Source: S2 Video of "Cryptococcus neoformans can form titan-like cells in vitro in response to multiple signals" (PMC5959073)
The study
The authors grow this encapsulated pathogenic yeast in different culture media and test how factors such as serum, nutrient level, CO2, azide and cell density affect cell body and capsule size.

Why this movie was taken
It follows live cells in the test medium, TCM (5% Sabouraud, 5% fetal calf serum, 50 mM MOPS pH 7.3, 15 µM sodium azide); a companion movie shows cells in plain Sabouraud. Yeasts were inoculated at 10^4 cells/mL in a 96-well plate at 37°C with 5% CO2. The strain is not stated for this movie; most experiments use wild-type H99 (serotype A). Single panel, greyscale, 20x objective; no fluorescent marker or stain is mentioned. One picture every 3 min, played at 12 frames per second. The printed clock gives total time in TCM, from 480 to 1200 min; filming began after 8 h in the medium. Scale bar 10 µm.

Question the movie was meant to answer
What do individual yeast cells do over time in this medium: does their size change, do they bud, and when?

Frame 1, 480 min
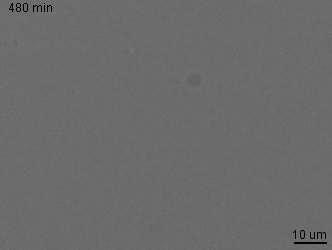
No *Cryptococcus* cell lies in this field yet, 8 h into TCM, which fits the sparse seeding (10^4 cells/mL). The faint, edgeless 4 µm spot shows no refractile wall and no internal texture, so it is better read as a mark in the optics than as a yeast. The cells to be followed each have a chitin- and glucan-rich wall that must be remodelled for the body to expand, a nucleus and vacuole inside, and a polysaccharide capsule outside. Without a stain such as India ink, the capsule is almost transparent here, so this movie can report cell-body size but not capsule thickness.

In rich medium, this yeast normally grows modestly, buds and separates within a few hours, which keeps cell size steady. TCM presses on that coupling: nutrients are scarce, serum and CO2 are host-like signals known to promote capsule growth, and low-dose azide probably restrains mitochondrial respiration by inhibiting cytochrome oxidase. Sparse seeding also limits signals from neighbours. The test is whether growth still leads to budding or continues without division.

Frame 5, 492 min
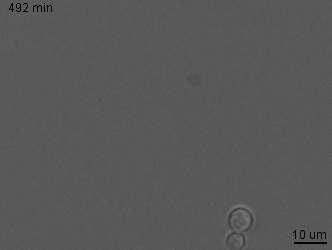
Two *Cryptococcus* yeasts have been carried into view, and their sharp, refractile walls give the first look at cells in TCM. Measured across the dark wall ring, the larger cell body is about 7 µm and its partner about 5.5 µm, both within the ordinary yeast range. They move together by several micrometres between 486 and 489 min, then almost stop. These yeasts are non-motile, so fluid or stage drift explains this. Neither body measurably enlarges.

Their walls appear to touch, whereas capsules would tend to hold unrelated cells apart. They are therefore probably a mother with a large bud or a recently separated daughter, although overlap in depth is possible. If so, at least one budding cycle proceeded in TCM. The uneven cytoplasm suggests vacuoles or other organelles, which cannot be identified without a stain.

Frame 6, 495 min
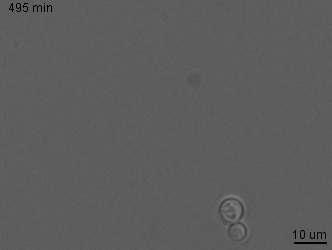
The two yeast bodies stay joined while the pair is moved, which strengthens the mother-and-daughter reading and weakens chance overlap in depth. In 3 min the larger cell shifts about 4 µm and the smaller about 3 µm, so the line between them swings by roughly 25-30°, yet their walls still meet at one narrow point. Unattached neighbours would more likely have drifted apart. The bud neck may still hold them, or cytokinesis may be finished with wall or capsule material keeping them together; this image cannot separate the two. The movement itself is passive, since the yeasts have no motility.

Neither cell grows measurably: the bodies remain about 7 µm and 5.5 µm. The smaller one, now wholly in view, is round and carries no bud of its own. Wall expansion and bud growth take tens of minutes or longer, so 3 min without change does not show arrest. The rearranged cytoplasmic texture probably reflects rotation or focus as much as organelle movement.

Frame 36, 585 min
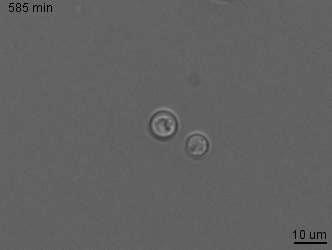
Both *Cryptococcus* cells are now enlarging without budding: growth continues while no new division begins. Across the wall ring, the larger body expands gradually from about 7.1 to 8.0 µm and the smaller from about 5.4 to 6.5 µm, roughly 1.4-fold and 1.8-fold in volume if spherical. The steady rise in both argues against a focus effect alone. It probably requires wall loosening and new chitin and glucan, with turgor expanding the body. A daughter recovering size after division would explain the smaller cell's growth, but less easily its partner's.

The cells touch until 525 min and come apart between 528 and 531 min, so this is probably final mother-daughter separation, with cytokinesis possibly completed earlier. The gap then widens to about 4 µm and nearly stabilises while they remain neighbours. Transparent capsules may fill that space and push them apart, though drift could also do so. Ninety minutes without a bud suggests a delayed cell cycle, but cannot establish arrest.

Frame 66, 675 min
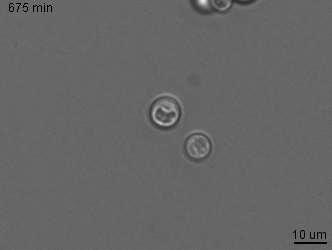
Both *Cryptococcus* cells keep enlarging without budding, so cell-body growth remains uncoupled from division. The larger body goes from about 8.0 to 8.9 µm and the smaller from 6.5 to 7.9 µm, roughly 1.4-fold and 1.8-fold in volume if spherical, the same pace as in the previous 90 min. The smaller cell is now bigger than its partner was when first measured, so ordinary daughter recovery no longer explains its growth. Neither has budded in the nearly 2.5 h since they came apart. Both remain below the 10 µm body size often used to define titan cells (PMC5959070).

The larger cell's dark internal patches merge and shift into a broad, two-lobed compartment by 675 min. This is probably vacuole fusion or enlargement, which would add volume cheaply, though rotation or focus could contribute.

The gap widens to about 5 µm, as the larger cell moves while the smaller stays put. Capsule growth is possible, but local drift is not excluded. A neighbouring cluster enters view, too incompletely to show whether it is budding.

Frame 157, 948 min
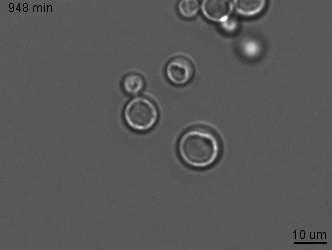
The two *Cryptococcus* cells have taken different paths: one resumes budding while its neighbour keeps enlarging. The originally larger cell shows a bud from about 711 min, so its cell-cycle delay was temporary. That bud grows to ordinary yeast size and comes away between 843 and 846 min, some 135 min after it appeared, and is now the free cell. A second bud already stands near the old neck at 846 min and reaches about 6 µm by 903 min. The mother's diameter growth falls from about 0.65 to 0.3 µm per hour soon after budding begins, leaving it at 10.6 µm, probably because new material now goes into daughters.

The originally smaller cell holds its position and grows at about 1.1 µm per hour, from 7.9 to 13.3 µm, nearly 5-fold in volume if spherical. It passes the 10 µm titan threshold about 800 min with no bud at any time. A broad, smooth compartment, probably a vacuole, crowds its cytoplasm against the wall; a single large vacuole is reported in titan cells (PMC5959070), which are also polyploid, but DNA content is not visible here. The free cell, about 7 µm at release, enlarges unbudded to 8.6 µm, so it too grows without dividing.

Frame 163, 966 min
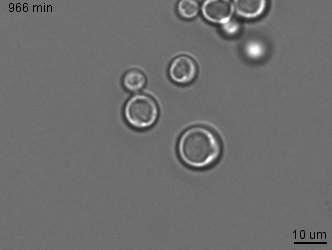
The bud on the smaller mother keeps growing while the titan-sized cell stays unbudded, so the two fates persist. The attached bud widens from about 6 to 6.5 µm, a small change at this resolution, as its mother stays between 10.5 and 11 µm. Secretion is probably still directed mainly into the bud. The titan-sized cell remains near 13.3 µm, with any further growth too small to measure confidently in 18 min.

Inside that cell, the thick cytoplasmic crescent moves progressively from one side of the wall to another, roughly a quarter turn, around the broad, probable vacuole. The vacuole and cytoplasm may be rearranging, or the round cell may be rolling. The crescent could become a bud site, but no protrusion has formed. The free cell, about 8.6 µm, changes more irregularly: its dark compartment broadens and rounds within minutes, fitting vacuole remodelling, although rotation or focus could contribute.

In the cluster, a small, defocused body stays against a large cell and is probably a bud.

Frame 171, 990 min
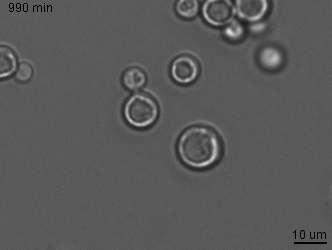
The titan-sized cell remains unbudded while its smaller neighbour's bud stays attached, so the split between enlarging and dividing persists. The titan-sized body, about 13.5 µm, gains at most a few tenths of a micrometre in 24 min, and the 6.5 µm bud does not grow measurably. The smaller mother now tapers toward its bud, which fits a persisting bud neck, though a slight tilt could also expose it.

Inside the titan-sized cell, the thick cytoplasm is first indented, then briefly flattened along the probable vacuole, and finally thins. Changes this quick favour soft internal membranes rearranging, though rolling could contribute. No protrusion has followed by 990 min, so whether this cytoplasm marks a future bud site stays open.

A separate large cell with a small attached body, probably its bud, drifts in by 972 min and rotates passively. In the cluster, another small body appears beneath a large cell between 978 and 981 min, too abruptly for growth. Rotation or drift probably exposed it, so it does not date a new budding event.

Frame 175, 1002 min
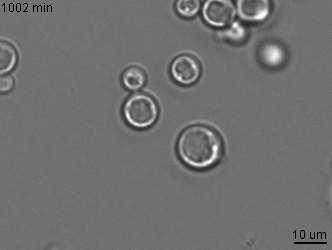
The titan-sized cell is probably beginning to set up a bud site, although nothing yet stands clear of it. From about 993 min its dark wall ring becomes locally brighter at one spot on a flank, and the change strengthens step by step through 1002 min without moving. A change fixed to one point of the wall fits local wall loosening and delivery of new material better than a roll or refocus, which should affect more of the rim. Its cytoplasm also gathers into a bright, refractile patch just beside this spot, next to the broad, probable vacuole. Dense cytoplasm or storage granules could cause the patch, and its brightness may depend on focus. The body, now about 13.8 µm, does not measurably enlarge in these 12 min.

The smaller mother and its 6.5 µm bud also stay together, but the mother is rounder and its taper toward the bud has gone since 993 min. Such a quick loss favours a tilt or focus change over wall remodelling, weakening the taper as evidence for an open neck. Closure of the neck cannot be excluded.

The free cell's dark compartment changes from round to lobed, probably a vacuole remodelling or turning. The separate mother's small body swings about 60° around it in steps without detaching, strengthening its identity as a bud.

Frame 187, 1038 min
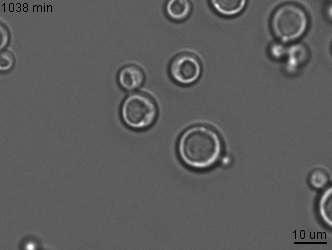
The titan-sized cell has begun to bud, so its long growth phase was a delayed division rather than permanent arrest. A faint bump shows outside its wall from about 1005 to 1008 min, at the flank where the wall ring had begun to change, and it becomes a distinct body about 2 to 2.5 µm across by 1038 min. Its gradual emergence at one fixed site favours a bud over stuck debris. No bud had been seen on this cell since the pair separated, almost 8 h earlier. The mother now gains diameter at less than half its earlier 1.1 µm per hour, reaching about 14 µm. The slowing begins at about 980 to 1010 min, with the first signs of the bud site, so wall synthesis and secretion were probably redirected there.

The bright cytoplasm lay close to this site before the bump was clear, so it may have gathered for budding. In other work, titan cells produce daughters of ordinary size (PMC8510536). This bud is too young to test that.

The smaller mother keeps its bud, now 6.5 to 7 µm, with only marginal growth. The free cell enlarges to nearly 10 µm, still unbudded, and its dark compartment rounds up again, probably through vacuole remodelling. From 1008 min a second separate large cell drifts in at the edge with a small body attached.

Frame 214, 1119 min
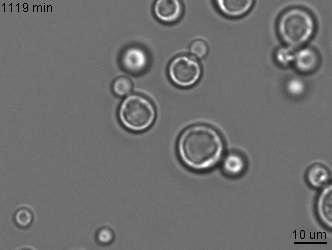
Growth has shifted largely into buds: three neighbouring *Cryptococcus* cells are now budding, while their mothers enlarge only slowly. The titan-sized cell's bud widens from about 2 to 2.5 µm to roughly 6 to 7 µm, most quickly before 1080 min, while its mother goes from about 14 to 14.6 µm. Secretion is probably directed mainly into the daughter, which remains attached at ordinary yeast size; defocus blurs its exact width. The free cell starts a bud at about 1050 to 1053 min, some 205 min after its own release and after enlarging from 7 to 10 µm. The bud reaches about 5.5 to 6 µm, showing that this cell too can divide.

The smaller mother shows a third bud from about 1059 to 1062 min, at the contact with its second daughter, which jumps away between 1065 and 1068 min and then drifts out of focus. A new bud before that departure suggests cytokinesis was already complete, so the second daughter was probably held on by wall or capsule. It had stayed against its mother for about 220 min since first appearing, compared with 135 min for the first. The third bud reaches about 6 µm by 1119 min. The cluster also loses a rounded body between 1053 and 1056 min, probably a released daughter.

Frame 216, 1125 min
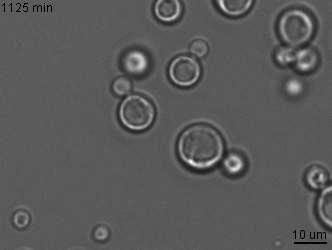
The three budding mothers are rearranging their interiors while their buds pause or grow too slowly to measure: over 6 min the buds stay near 6 to 7 µm and remain against their mothers. In the free cell that has budded, a bright wedge of cytoplasm indents the probable vacuole beside the bud neck at 1119 min. It is gone by 1122 min, leaving the vacuole round. Cytoplasm or an organelle may have moved near the neck. In this yeast the nucleus is known to enter the bud for mitosis (PMC6392335), but without a label I can only guess at that here.

In the titan-sized cell, the thick cytoplasm next to its bud thins between 1122 and 1125 min, and the brightest patch now lies farther from the neck. Slight rolling or refocusing could contribute, so this need not reflect bud growth.

The smaller mother's previous daughter shifts about 1 µm back toward its mother and her new bud while the mother holds position. Independent movement supports the reading that they have separated, but shows no steady repulsion.

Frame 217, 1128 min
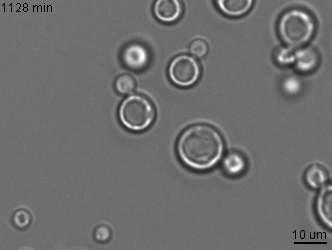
The three buds stay against their mothers without measurable growth, so this interval mainly shows cell contents and cell contacts rearranging. The bud on the smaller mother swings about 5 to 8° around it, a little under 1 µm, while the mother stays in place. A small roll of the whole pair or a flexible attachment could explain this. The previous daughter jumps almost 2 µm away, again without its mother, which more than undoes its approach in the previous few minutes. Their separation therefore looks secure. Passive bobbing of a loose cell or flow is the likelier cause, although a push through transparent capsules cannot be excluded.

In this mother, cytoplasm thickens along the flank away from the bud, with bright patches on either side, and the probable vacuole sits off-centre. Rolling may contribute here.

In the titan-sized cell, the bright patch disappears and the texture around the probable vacuole changes while its bud stays fixed. With the bud as a landmark, internal movement or refocusing is likelier than rolling, except about the mother-bud axis. Its earlier brightness therefore cannot be tied to bud growth.

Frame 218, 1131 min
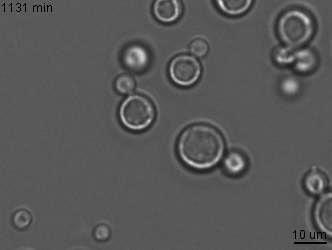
The body attached to the second separate large mother, which drifted in after 1008 min, shows a fine point, about 0.5 to 1 µm long, on its far side. This may be a very young bud. A faint streak lay at the same pole inside its outline at 1128 min, and now the tip stands clear of the wall. The pair also shifts almost 2 µm in 3 min, so a slight roll could have exposed an existing bump, and wall debris or capsule material remains possible. If it is a bud, this roughly 7 µm body is probably a daughter that has completed division but is still held against its mother. The shared movement supports attachment but cannot show whether the neck is open.

The other three buds stay against their mothers without measurable growth, and the smaller mother's previous daughter hardly moves. The mother's bright flank patches fade around its probable vacuole, perhaps through cytoplasmic movement, though the whole image darkens too.

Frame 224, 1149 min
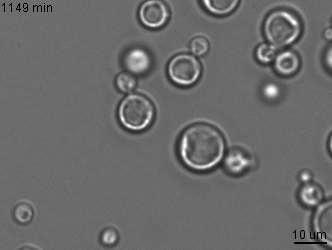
The small daughter-sized cells are now budding themselves, so ordinary cycling resumes in cells born from enlarged mothers. The point on the body held against the second separate large mother grows steadily at one fixed pole, from under 1 µm to about 3 µm across in 18 min. That confirms a young bud and makes debris or an exposed old bump unlikely. Its parent has probably finished cytokinesis and remains stuck by wall or capsule.

The titan-sized cell's daughter also gains a bright point on its far side, clear from about 1143 min and still there at 1149 min. This is probably a bud too, though the daughter is out of focus. If so, it became able to bud about 2.3 h after emerging, while still against its mother, whereas its mother went almost 8 h without a visible bud.

Inside the titan-sized cell, bright cytoplasm gathers on the flank away from the daughter, with no protrusion there. The other two buds stay near 6 µm, and the cluster's two smaller bodies become sharper and easier to separate, probably by tilting.

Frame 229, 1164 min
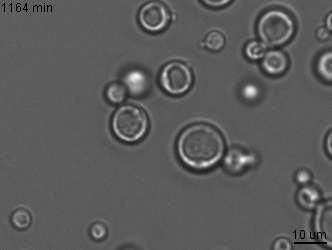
The free cell has released its daughter, completing a budding cycle about 105 min after that bud appeared. Mother and daughter still touch at 1155 min but lie about 7 µm apart at 1158 min, then almost stop separating. Cytokinesis was probably already finished. Several other cells shift at the same moment, so flow or disturbance may have broken the last wall or capsule link, although capsule repulsion could help. By 1161 min the roughly 6 µm daughter carries a fine point, and a faint bump marks its mother's flank near the old bud site. Either could be a new bud or leftover wall material.

The titan-sized cell's daughter now carries a bright body about 2 to 3 µm across, strengthening the case that it is budding. The young bud in the second separate pair widens from about 3 to 4 to 4.5 µm. The titan-sized mother stays near 14.5 to 15 µm while its bright cytoplasm shifts along the wall, without a second bud.

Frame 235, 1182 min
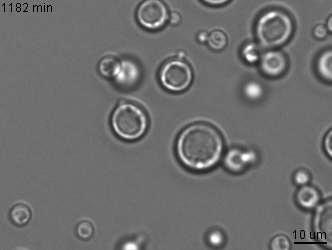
Budding is now quick and repeated, with new cycles starting close to the end of the last. The free cell and its released daughter each grow a bud: their points enlarge steadily to about 2 and 3 µm, so leftover wall material, which I had left open, is now unlikely. The mother's bump appeared within minutes of separation, so the cycle probably restarted before the daughter came away. Its bud swings about 30° around it after 1179 min, probably a passive roll. Another cell above this pair also grows a bud, from a point to about 3 µm.

The smaller mother releases its third daughter between 1167 and 1170 min, about 110 min after that bud was first seen, close to the free cell's timing. The daughter moves beside, then across, its defocused older sibling, so they lie at different depths. A faint bump near the mother's old bud site could be a new bud or a remnant.

The titan-sized cell stays near 15 µm without a second bud, while its attached daughter's bud, about 3 µm, becomes clearer.

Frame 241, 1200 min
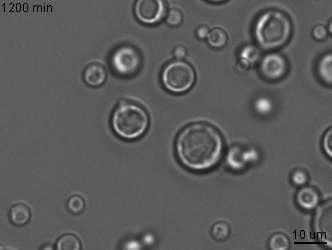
Ordinary budding continues around the titan-sized cell, which stays near 15 µm and has not visibly started a second bud. The free cell's bud widens from about 2 to 4 µm, its released daughter's from about 3 to 4 µm, and the bud on the cell above them from 3 to about 5 µm, as secretion probably stays directed into the buds.

The smaller mother's bump persists as a blunt beak without clear growth. A wall remnant is therefore more likely than before, although a slow or partly hidden bud is possible. Her third daughter moves clear of its defocused older sibling between 1182 and 1185 min, confirming that they merely overlapped. In the cluster, a body about 3 µm across appears within 6 to 9 min beside one of the smaller bodies, probably an existing bud brought into view by tilting rather than one formed that fast.

Inside the titan-sized cell, the smooth, probable vacuole gives way to coarser texture after a bright edge forms by 1197 min, through internal rearrangement or refocusing. Over the movie, enlargement without division was thus prolonged yet reversible: enlarged cells went on to produce smaller daughters, several of which soon budded.

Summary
*Cryptococcus* normally keeps its size steady by coupling growth to budding. In TCM these cells loosened that coupling and later restored it. Two touching yeasts, probably mother and daughter (about 7 and 5.5 µm at 492 min), came apart at 528-531 min and enlarged without budding to 8.9 and 7.9 µm by 675 min. Wall remodelling, turgor and probably vacuole enlargement would drive this.

Their fates then split. The initially larger cell budded from about 711 min and its growth slowed, from about 0.65 to 0.3 µm per hour; it reached 10.6 µm by 948 min. It released daughters at about 846, 1068 and 1170 min. The initially smaller one grew at about 1.1 µm per hour to 13.3 µm by 948 min, 12- to 15-fold its starting volume if spherical. Its wall changed at a future bud site from about 993 min, a bump followed by 1008 min, and its growth slowed to about 0.4 µm per hour, probably because secretion was redirected. Its bud reached ordinary yeast size by 1119 min while the mother ended near 15 µm. The first released daughter itself enlarged from 7 to 10 µm before budding at about 1050 min. Late cycles, from bud to release, took about 105-110 min, and several small daughters budded too.

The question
The movie answers this largely. Individual cells clearly enlarge: 492 to 675 min shows both growing unbudded, and 948 min shows one well past 10 µm. They also bud, at different times and sizes: about 711 min at 9.5 µm for one, 993-1008 min at 13.8 µm for the titan-sized cell, and 1050-1053 min at 10 µm for the free cell. Frames from 1131 to 1200 min show daughters budding at ordinary size.

Only one cell was followed from ordinary to well beyond 10 µm, although its relatives are traced through every interval. The first 8 h, capsule and DNA content are not visible. In the companion Sabouraud movie, cells stay about 4.5-5 µm (largest near 6 µm) and bud until they crowd the field, so enlargement goes with the medium; which ingredient matters is not tested here. Another companion movie in TCM shows a second cell growing unbudded from about 6 to 12 µm and budding near 837 min.

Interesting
1. The initially smaller partner, probably the daughter, became the titan-sized cell. Age or cell-cycle stage on exposure might set fate; unbudded cells with replicated DNA are known under stress in this yeast (PMC8510536). Confidence is low, with one pair. Tracking many pairs with a nuclear marker and DNA measurement would test this.

2. Cells born at different times behaved differently: the daughter released at 846 min enlarged for about 205 min before budding, whereas its own daughter, released at 1158 min, carried a bud within minutes at 6 µm. The medium may have changed, through azide loss or secreted signals, or the enlarging state may not be inherited. The timing is secure, the cause a guess. Exchanging medium under flow, or moving daughters into fresh or conditioned TCM, would separate these.

3. Mother growth slowed as the bud or its site appeared, in two cells at different times, so bud initiation may be what ends enlargement. Confidence is moderate. New buds also appeared near old bud sites at or before the previous daughter's release, so cytokinesis probably precedes physical release. A septin label, chitin stain and photobleaching of cytoplasmic GFP across the neck would test both.

